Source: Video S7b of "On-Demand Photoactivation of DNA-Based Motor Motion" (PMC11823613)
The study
The authors build cell-free synthetic motors, 5 µm silica beads carrying DNA "legs" that bind RNA "fuel" on a gold-coated chip, where RNase H cuts RNA paired with DNA. They test whether UV light can control the motors.

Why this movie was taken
It is an additional recording of the "on-demand" design. Fuel is covered by photocleavable RNA blocking strands, and photocleavable DNA stalling strands are meant to tether the beads; 375 nm UV cuts both. Left: brightfield (beads). Centre: Cy3 on the RNA fuel (red), quenched while the blocking strand is bound; signal reports uncovered fuel, dark marks within it can report consumed fuel, and imaging also bleaches Cy3. Right: merge. One frame per 10 s for 40 min, clock in min:s, 100× objective. A small top-left region was activated beforehand for focusing in long recordings. The time of the main UV exposure and the scale bar length are not stated.

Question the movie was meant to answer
How do bead positions and the Cy3 signal behave before and after UV exposure, and where?

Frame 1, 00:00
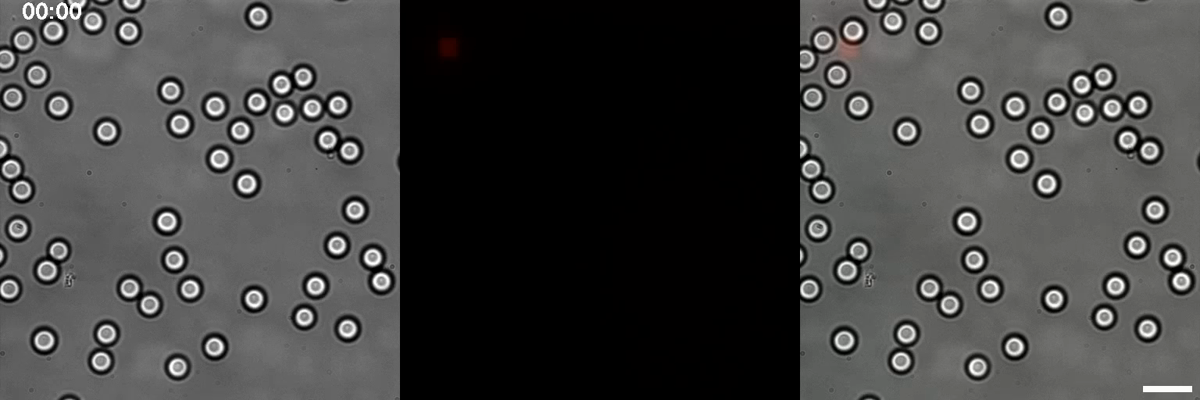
These DNA motors are 5 µm silica beads whose many DNA legs pair with RNA fuel anchored to the gold surface. RNase H cuts only the RNA of a DNA-RNA duplex, so it destroys the fuel under a bound bead and frees those legs to catch intact fuel nearby. In related motors, this burnt-bridge cycle rolls the bead away from its spent track, powered by fuel hydrolysis and biased by the fuel gradient it creates.

Here the cycle should be locked twice. RNA blocking strands cover the fuel, and the resulting RNA-RNA duplex is not an RNase H substrate, while DNA stalling strands should hold the beads in place. UV at 375 nm should cut both, so the experiment asks whether light releases motion, and where.

At the start, fuel across almost the whole field appears blocked: Cy3 is dark under and between roughly fifty scattered beads, as expected while it is quenched, although darkness alone cannot show how much fuel is present. The exception is the small patch activated for focusing, where faint Cy3 shows that fuel is present and has been uncovered. Some beads sit close to that patch. Whether any bead is tethered or moving cannot be judged from one frame.

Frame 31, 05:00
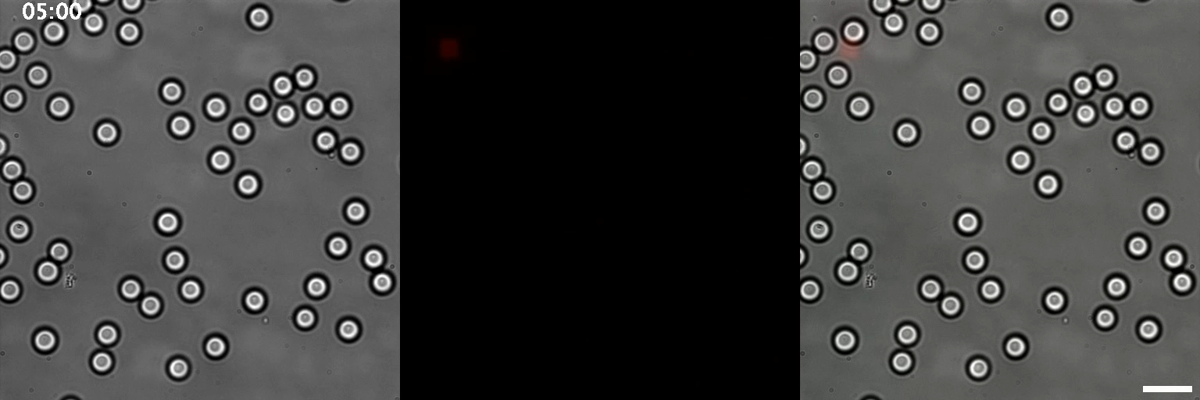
The motors stay locked for these five minutes, as expected if blocking strands keep the fuel covered and stalling strands hold the beads. Nearly every bead keeps its place relative to its neighbours; the roughly one-pixel displacement they share is stage drift. Two exceptions each shift about a tenth of a diameter. One bead within the dense cluster moves against its neighbour at about 01:40 and stays there, and one bead of the close pair beside that cluster edges away from its partner after about 04:00. These are probably weakly held beads settling or wobbling on a few flexible tethers, since one small step does not show fuel-driven rolling.

Cy3 remains quenched outside the focusing patch, with no sign that the main UV exposure has happened. The patch stays faint and confined, as expected for uncovered fuel anchored to the gold. The beads near it also stay put, so uncovering this small area has not released its neighbours. In this study's recording without stalling strands, beads on blocked fuel wander freely, so something does hold these ones. Stillness alone cannot separate stalling-strand tethering from nonspecific sticking; release after UV would be the test.

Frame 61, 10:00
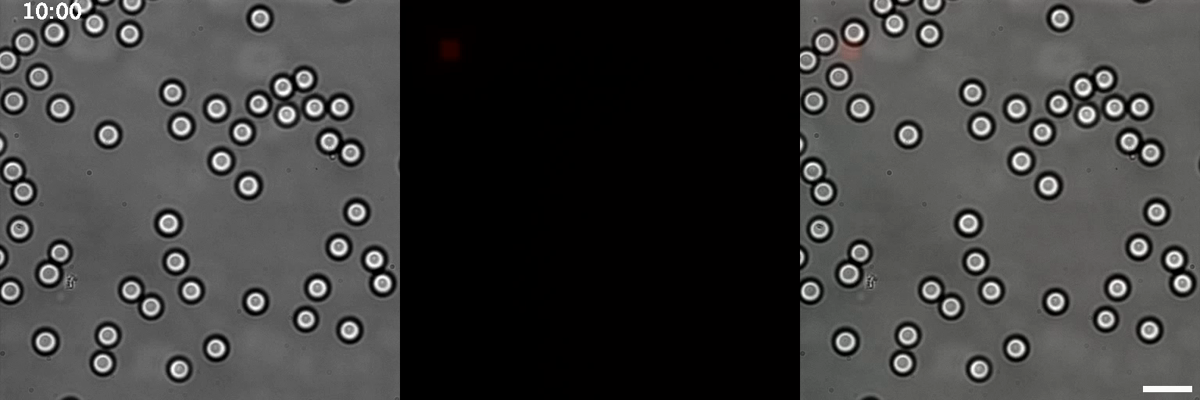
The motors remain locked through ten minutes. Cy3 is still quenched across the field, so the blocking strands probably still cover the fuel and RNase H has little DNA-RNA duplex to cut. Nearly all beads keep their arrangement apart from shared drift.

The bead beside the dense cluster that had edged away from its partner now shifts back toward it. It does so in one small step at about 06:30-06:40, then stays near its new place. This reversal supports the earlier idea of a bead wobbling on a few flexible tethers. A burnt-bridge motor would be expected to keep moving away from spent fuel, although one short return does not rule out other causes.

The uncovered fuel in the focusing patch stays confined, but its Cy3 falls by nearly a fifth over these five minutes. Bleaching from repeated imaging is the likeliest reason, since no bead crosses the patch to consume fuel along a track.

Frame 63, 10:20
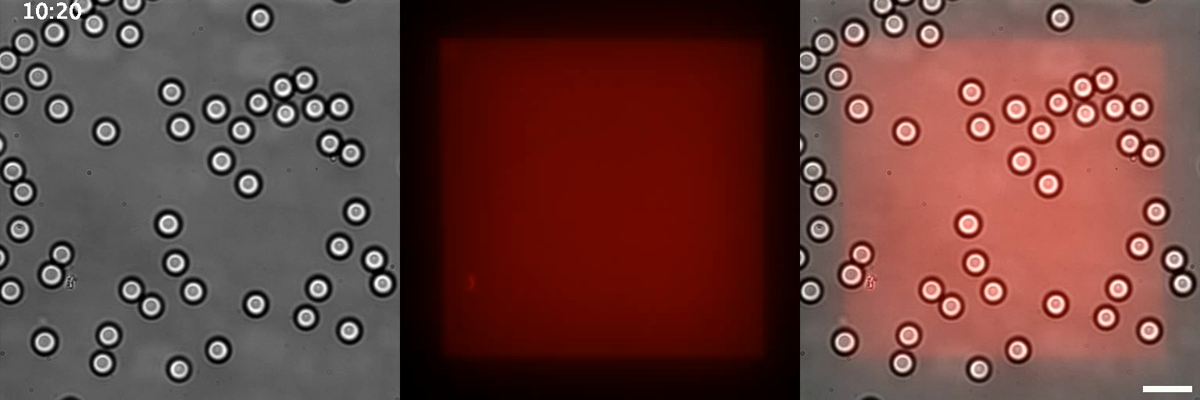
UV has now unlocked the fuel. Outside the old focusing patch, Cy3 is already faintly raised at 10:10 and rises steeply by 10:20 across a large, sharp-edged square holding most of the beads. Light probably cuts the blocking strands into short fragments that fall off within seconds, separating Cy3 from its quencher. The confinement to a square argues for patterned photocleavage of strands on anchored fuel; the weak glow beyond its edges may be stray UV or scattered signal. The focusing patch, already uncovered, no longer stands out.

Some beads inside the square begin to shift. The isolated bead toward the patch steps roughly a fifth of a diameter by 10:10, and others make smaller moves in differing directions, which shared drift cannot explain. Beads well outside stay put. Cut stalling strands could be loosening the tethers, but RNase H-driven rolling is not yet shown: no dark track of consumed fuel is visible behind any bead.

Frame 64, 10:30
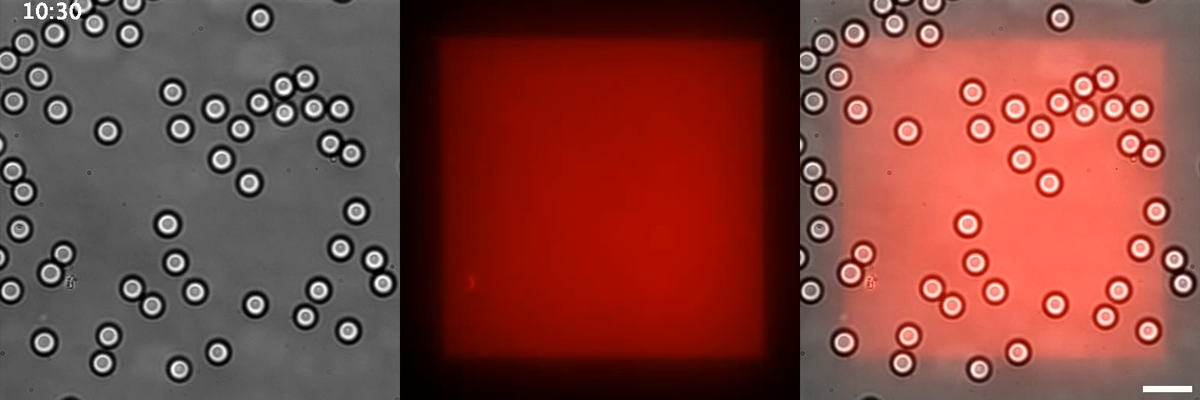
The fuel is still being uncovered: Cy3 brightens by more than half across the same square, without its edges spreading. Either UV is still cutting blocking strands, or strands already cut are still falling off; the signal cannot separate these. The fixed boundary supports release from anchored fuel, rather than dye diffusing outward. The smooth peak inside the square probably reflects uneven illumination.

Motion now spreads through the freed population. About three in five of the beads in or bordering the square take a detectable step in these ten seconds, each by up to about a tenth of a diameter and in its own direction; the isolated bead that stepped first is no longer exceptional. Beads well outside hold still, so this is not stage drift. Partly cut tethers would allow such shifts, and early leg-fuel binding could add to them. No clear dark mark of consumed fuel can be seen. Cy3 beneath the beads is at most about one percent low, too little to separate fuel loss from slight shadowing, so RNase H-driven rolling remains unproven.

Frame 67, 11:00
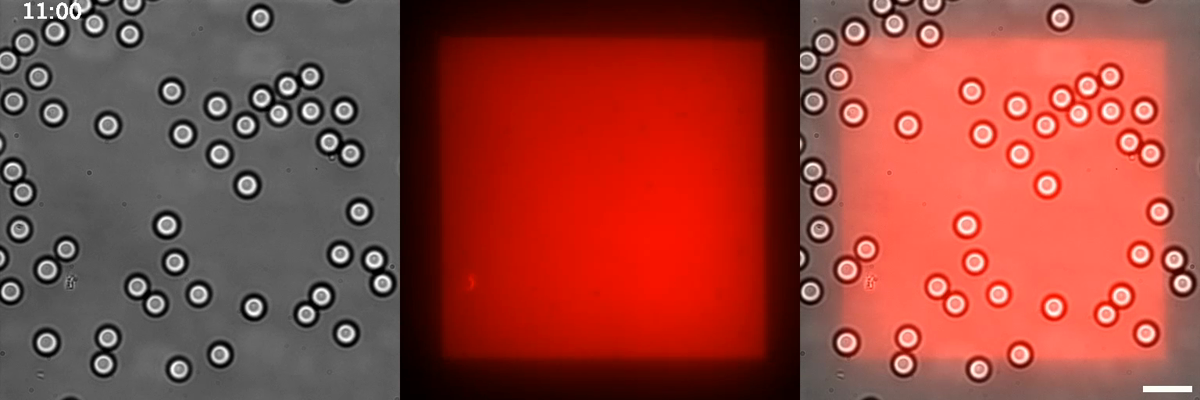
The motors now appear to start running on their uncovered fuel. Many beads inside the square keep stepping the same way from frame to frame, covering up to a quarter of a diameter in 30 s, each in its own direction. The lower bead of the dense cluster moves sideways, the isolated bead toward the focusing patch moves away from the square's centre, and beads well outside stay put. This persistence weakens my earlier wobble explanation, though loosened tethers could still contribute.

Faint dark spots also emerge in the Cy3, barely visible at 10:40 and clearer by 11:00. Several lie where beads sat at 10:30, and a few are already offset from the moving bead, so they are unlikely to be just bead shadows. RNase H has probably cut fuel paired with the legs there, releasing Cy3-bearing fragments, although incomplete uncovering beneath beads could look similar. Full tracks have not yet formed.

Each ten-second rise in Cy3 is smaller than the last, and nothing is clipped in the display, so the slowing is real: most blocking strands within reach of UV have probably gone.

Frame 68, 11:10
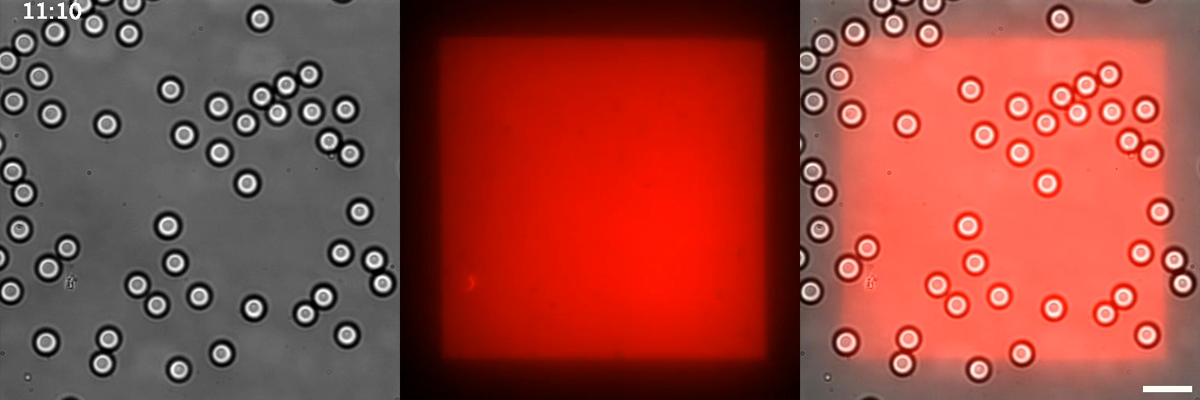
The freed motors keep walking and now leave spent fuel behind them. Inside the square, many beads take another step of up to about a tenth of a diameter, mostly continuing their earlier directions, while beads well outside hold still. Near the lower part of the square one close pair edges apart by about a tenth of a diameter, while another draws slightly closer, so neighbours neither clearly repel nor attract one another. That fits motors steered by the fuel each one happens to bind.

More dark Cy3 spots become visible. They lie behind their beads: below those moving upward, to the left of those moving right. Because the offset follows each bead's own path, a fixed shadow or camera misalignment fits poorly. RNase H cutting the fuel at old footholds, with loss of Cy3 fragments, now looks the likelier cause, although fuel left covered under each bead's starting position could still contribute.

Overall Cy3 gains only about four percent, in dimmer areas as much as in the brightest, so uncovering is nearly complete.

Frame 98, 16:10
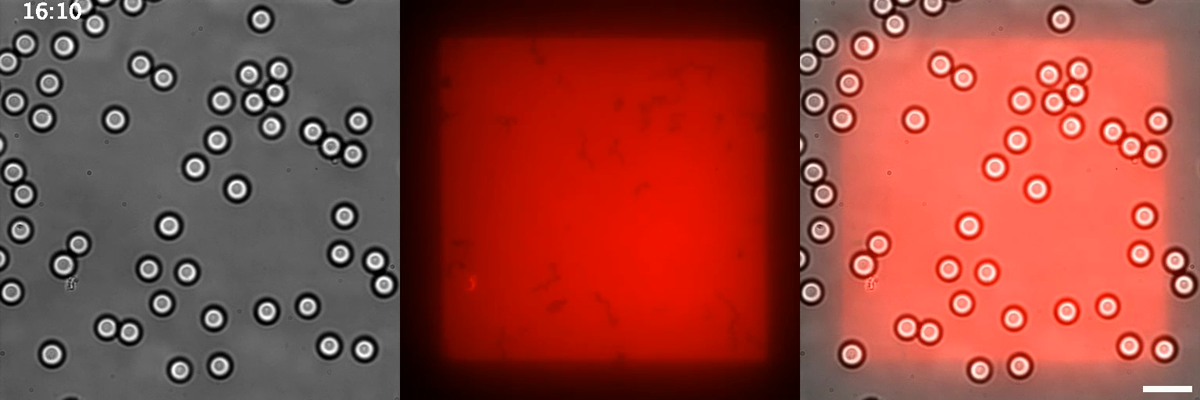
The unlocked motors now travel and write their paths into the fuel. Inside the square, most beads move half to two diameters on bending courses, while beads well outside stay put. Narrow Cy3-dark trails lengthen behind them and persist. One near the lower right runs from a bead's 11:10 position along its roughly two-diameter route. These trails cross ground that had been bright, so fuel never uncovered cannot explain them; RNase H cutting fuel at successive footholds fits best.

Two beads at the square's upper border move inward, as expected if legs catch only uncovered fuel, though a few others drift toward the edge. Pairs both split and form, so contact neither binds motors together nor keeps them apart.

Three beads inside barely move. One, near the right edge, had already stepped about a quarter of a diameter in the first minute and now sits on a lasting dark mark, so it probably stalled after cutting fuel rather than never being freed. Another rests against a neighbour, and the third, left of centre, has hardly moved at all; residual tethering or sticking may hold it.

Cy3 also dims gradually where no bead passed, probably by bleaching.

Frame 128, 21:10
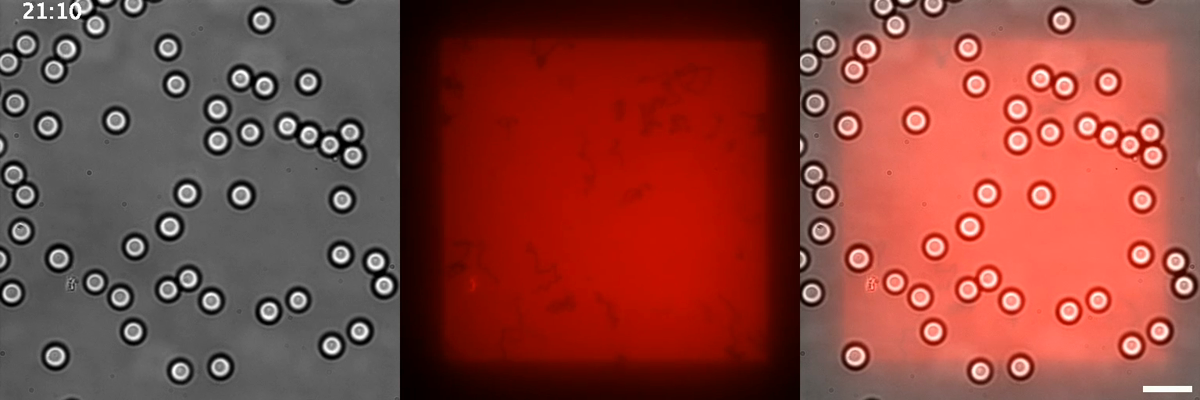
The motors keep consuming fuel, but their progress is now winding and uneven: net shifts range from almost nothing to nearly two bead diameters, while beads well outside the square stay put. About a quarter of the freed beads now move less than an eighth of a diameter, including several that ran earlier, so some motors stall after a short journey. The bead near the square's centre moves down and left until about 18:40, then turns back beside its earlier route, and its thin Cy3-dark trail becomes a broader patch. A spent track therefore does not forbid reversal; probably enough intact fuel remains alongside it for legs to bind.

The upper cluster rearranges, and one member joins the chain beside it, whose middle beads barely move. Contact may jam them, or fuel beneath them may be depleted; merging dark patches nearby fit overlapping paths.

The motionless bead left of centre shows no clear dark mark, unlike the one near the right edge. It is probably stuck without cutting much fuel, rather than stranded on spent ground.

Cy3 keeps dimming across unvisited areas, fitting bleaching, though slow cleavage by other means cannot be excluded.

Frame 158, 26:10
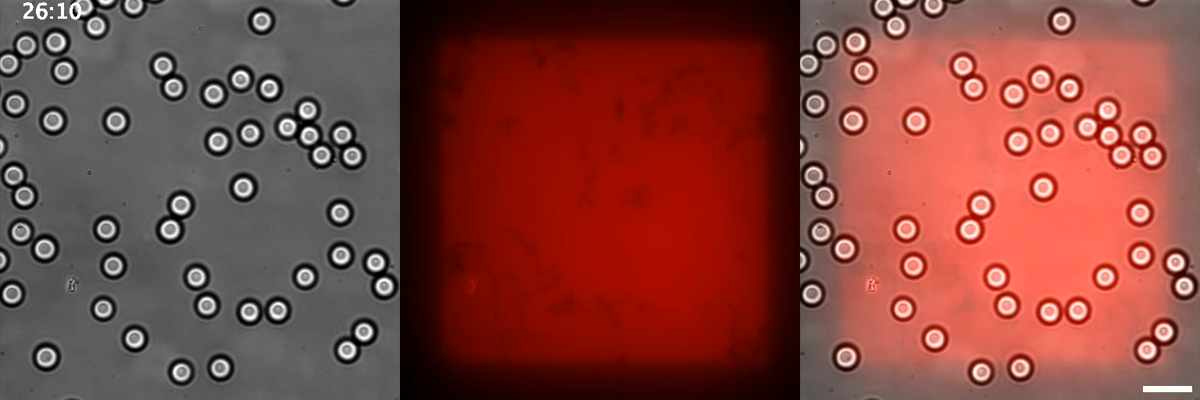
The motors that are still mobile keep running at a similar pace, moving up to about one and three-quarter diameters on winding routes. In the lower part of the square, one bead turns off its old path and heads right; a new branch grows from its Cy3-dark trail, so its legs are still finding and cutting intact fuel.

The central bead shows the opposite outcome. It circles locally and ends close to where it began, widening its dark patch into a loop-like area. Local consumption powers stepping without ensuring net travel, probably because fuel remains on several sides.

Contacts do not permanently jam motors. Two beads at lower left meet around 22:50, then part, one up and one down; a middle bead slides out of the chain, so that chain is less stuck than I suggested. Another joins it, and a pair forms at lower right.

About three in ten of the freed beads now barely move, some of them after earlier runs, so stalling is common. Beads well outside the square also hold, so mobility remains confined to UV-uncovered ground, while general Cy3 dimming continues.

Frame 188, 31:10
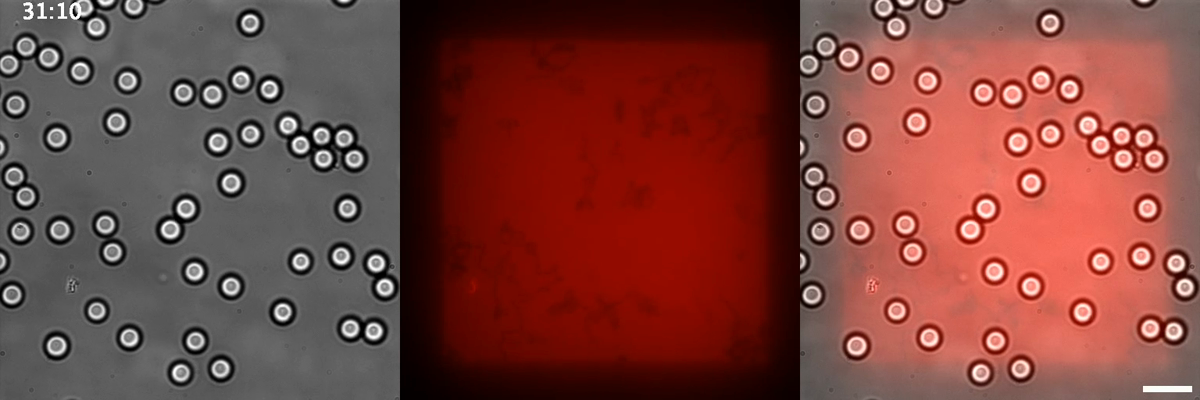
The still-active motors keep running on the remaining fuel, with local wandering still common, but stalling spreads: nearly two in five of the freed beads now shift less than an eighth of a diameter in five minutes. The fastest shift by about one and a half diameters: one leaves the upper pair while its former partner joins a neighbour, and one below centre curves downward. In the lower pair, the left bead departs up and left after about 28:40, leaving a Cy3-dark mark where the two had lingered, so that stay probably consumed fuel.

In the right-hand cluster, one bead moves down into the gap another opens. Such crowding may limit progress without stopping stepping. The central bead shifts left about half a diameter, then nearly stops, perhaps because its worked-over ground offers few intact footholds.

One bead just above the square steps half a diameter sideways between 28:40 and 29:30, then holds. Mobility is therefore not strictly confined to the square, as I suggested; stray UV may have loosened it, or a weak tether failed. General Cy3 dimming continues, yet new paths still come out about five percent darker than their surroundings, so motors are still cutting fuel.

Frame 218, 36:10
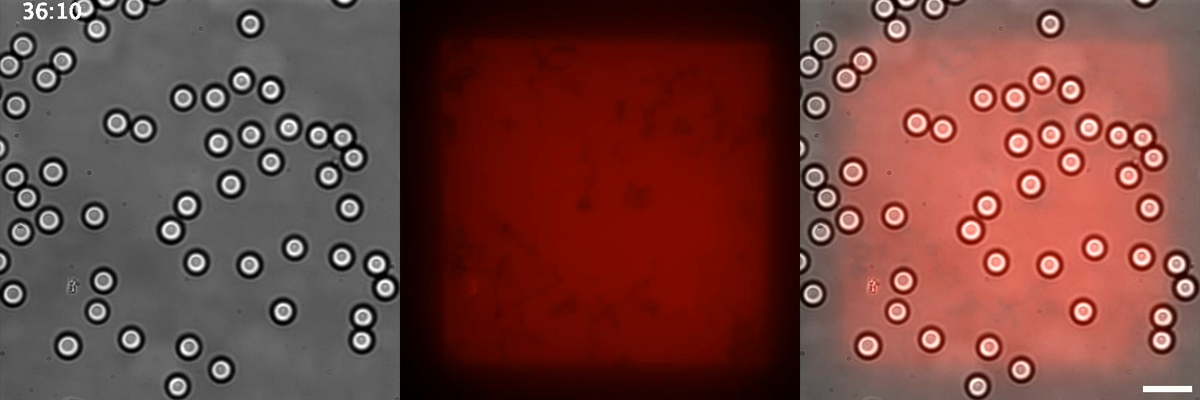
The motors split into runners and stalled beads 25 minutes after unlocking. The fastest, at upper left, travels about two diameters in a steady downward run and ends against a neighbour that barely moves. Its path turns about five percent darker in Cy3 than the ground beside it, so it is still cutting fuel. Yet nearly half of the freed beads now shift less than an eighth of a diameter, and the median shift is only about a quarter of that in the first full five minutes. Runners at full pace on fading Cy3 favour bleaching over widespread fuel loss; the stalled beads probably reflect local depletion, sticking or failing legs.

Crowding again proves reversible. One member of the right-hand cluster slides along its neighbour, separates after 34:30 and moves about 1.4 diameters down and left. The left-hand pair splits, while the lower-right pair parts slightly, swings from side-by-side to stacked and meets again. Legs probably keep catching intact fuel around these contacts.

Just below the square, one bead holds until another touches it around 34:30, then jumps half a diameter outward by 35:20. A push or broken tether fits this better than sustained rolling, though stray-UV uncovering remains possible. The central bead and the pair left of it stay nearly still; distant outside beads also hold.

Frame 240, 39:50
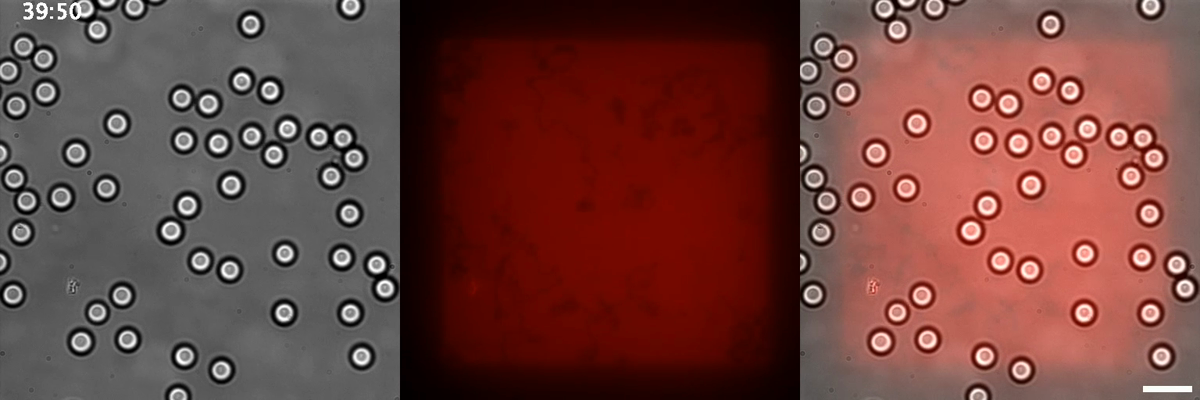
Some motors are still running nearly 30 minutes after unlocking, so neither the fuel nor the enzyme has run out, but about half of the freed beads now barely move. The right member of the upper-left pair leaves its still partner and runs about 1.7 diameters in a fairly steady course toward the upper cluster. The ground it crosses turns a few percent darker in Cy3, so it is cutting fuel as it goes. Left of centre, three beads wander about a diameter each, with pauses and turns, probably where intact and spent fuel are mixed. The lower-right pair finally separates. The central bead and its stationary neighbours barely move, as before.

Older Cy3-dark marks persist while the surroundings dim slightly, which fits anchored fuel that is cut and not replaced.

The bead just below the square shifts outward again by nearly half a diameter after 39:10, with no neighbour seen touching it, which weakens my push explanation. Two other outside beads, one above the square and one beyond its upper-left border, also jump within the same half minute and in roughly the same direction, while most outsiders hold. A brief shared disturbance acting on weak tethers could explain all three; stray UV is less likely for the more distant ones.

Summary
These cell-free motors roll by a burnt-bridge cycle: DNA legs pair with RNA fuel on gold, RNase H cuts the paired RNA, and freed legs bind intact fuel nearby. From 00:00 to 10:00 the motors stayed locked. Cy3 was quenched outside the small focusing patch, and the beads held still apart from shared drift and two shifts of about a tenth of a diameter, one of them reversed. Cy3 began rising at 10:10, climbed steeply across a sharp-edged square, and was near its maximum by 11:10, as expected if UV cut the blocking strands. Beads inside the square started shifting within the same 10–20 s, most were moving by 10:30, and they were stepping persistently by 11:00. Cy3-dark spots emerged from 10:40 and were trails by 16:10, crossing ground that had been bright, which fits fuel cut under moving beads. Until 39:50 the active motors wandered, turned, met and separated at an undiminished pace, but more and more stalled: three of 34 freed beads barely moved in the five minutes to 16:10, and 16 in the five minutes to 36:10. General Cy3 dimming was probably bleaching; fresh paths still turned darker than the ground beside them.

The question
The movie answers clearly where and when behaviour changed, and partly why. Before 10:10, beads were still and Cy3 was dark outside the focusing patch (00:00–10:00). Afterwards Cy3 rose and beads moved almost only inside the square (10:20, 11:10), leaving dark trails (16:10–36:10), with some still moving at 39:50. Most beads outside held still, serving as an internal control, although a few jumped. The UV exposure time is inferred from Cy3. The movie cannot separate the two locks, because UV should cut blocking and stalling strands together, and without an enzyme-free control it cannot prove that RNase H drives the motion.

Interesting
1. Beads shift as soon as Cy3 starts rising (10:10–10:30), before any clear dark mark appears. Tether loosening or early leg-fuel binding may precede rolling. I am moderately sure of the order, but rising Cy3 could hide slight fuel loss. Faster imaging with and without RNase H would test this.

2. Motors split into runners and stalled beads on the same uncovered ground. The median five-minute shift falls from about 0.6 to 0.15 bead diameters (16:10 to 36:10), while the fastest still cover two. The central bead doubles back, widens its dark patch (21:10, 26:10) and later nearly stops; another interior bead stays still throughout with no clear mark. Local depletion could trap the first and nonspecific sticking hold the second. I am confident of the stalling, less so of the causes. Adding fresh fuel, or varying leg density, could separate them.

3. Three beads outside the square jump within half a minute after 39:10, all in roughly the same direction; one had also jumped earlier. A brief disturbance acting on weak tethers fits better than three independent releases by stray UV, but I am unsure. Varying stalling-strand number, measuring UV spill and a no-UV control would help.

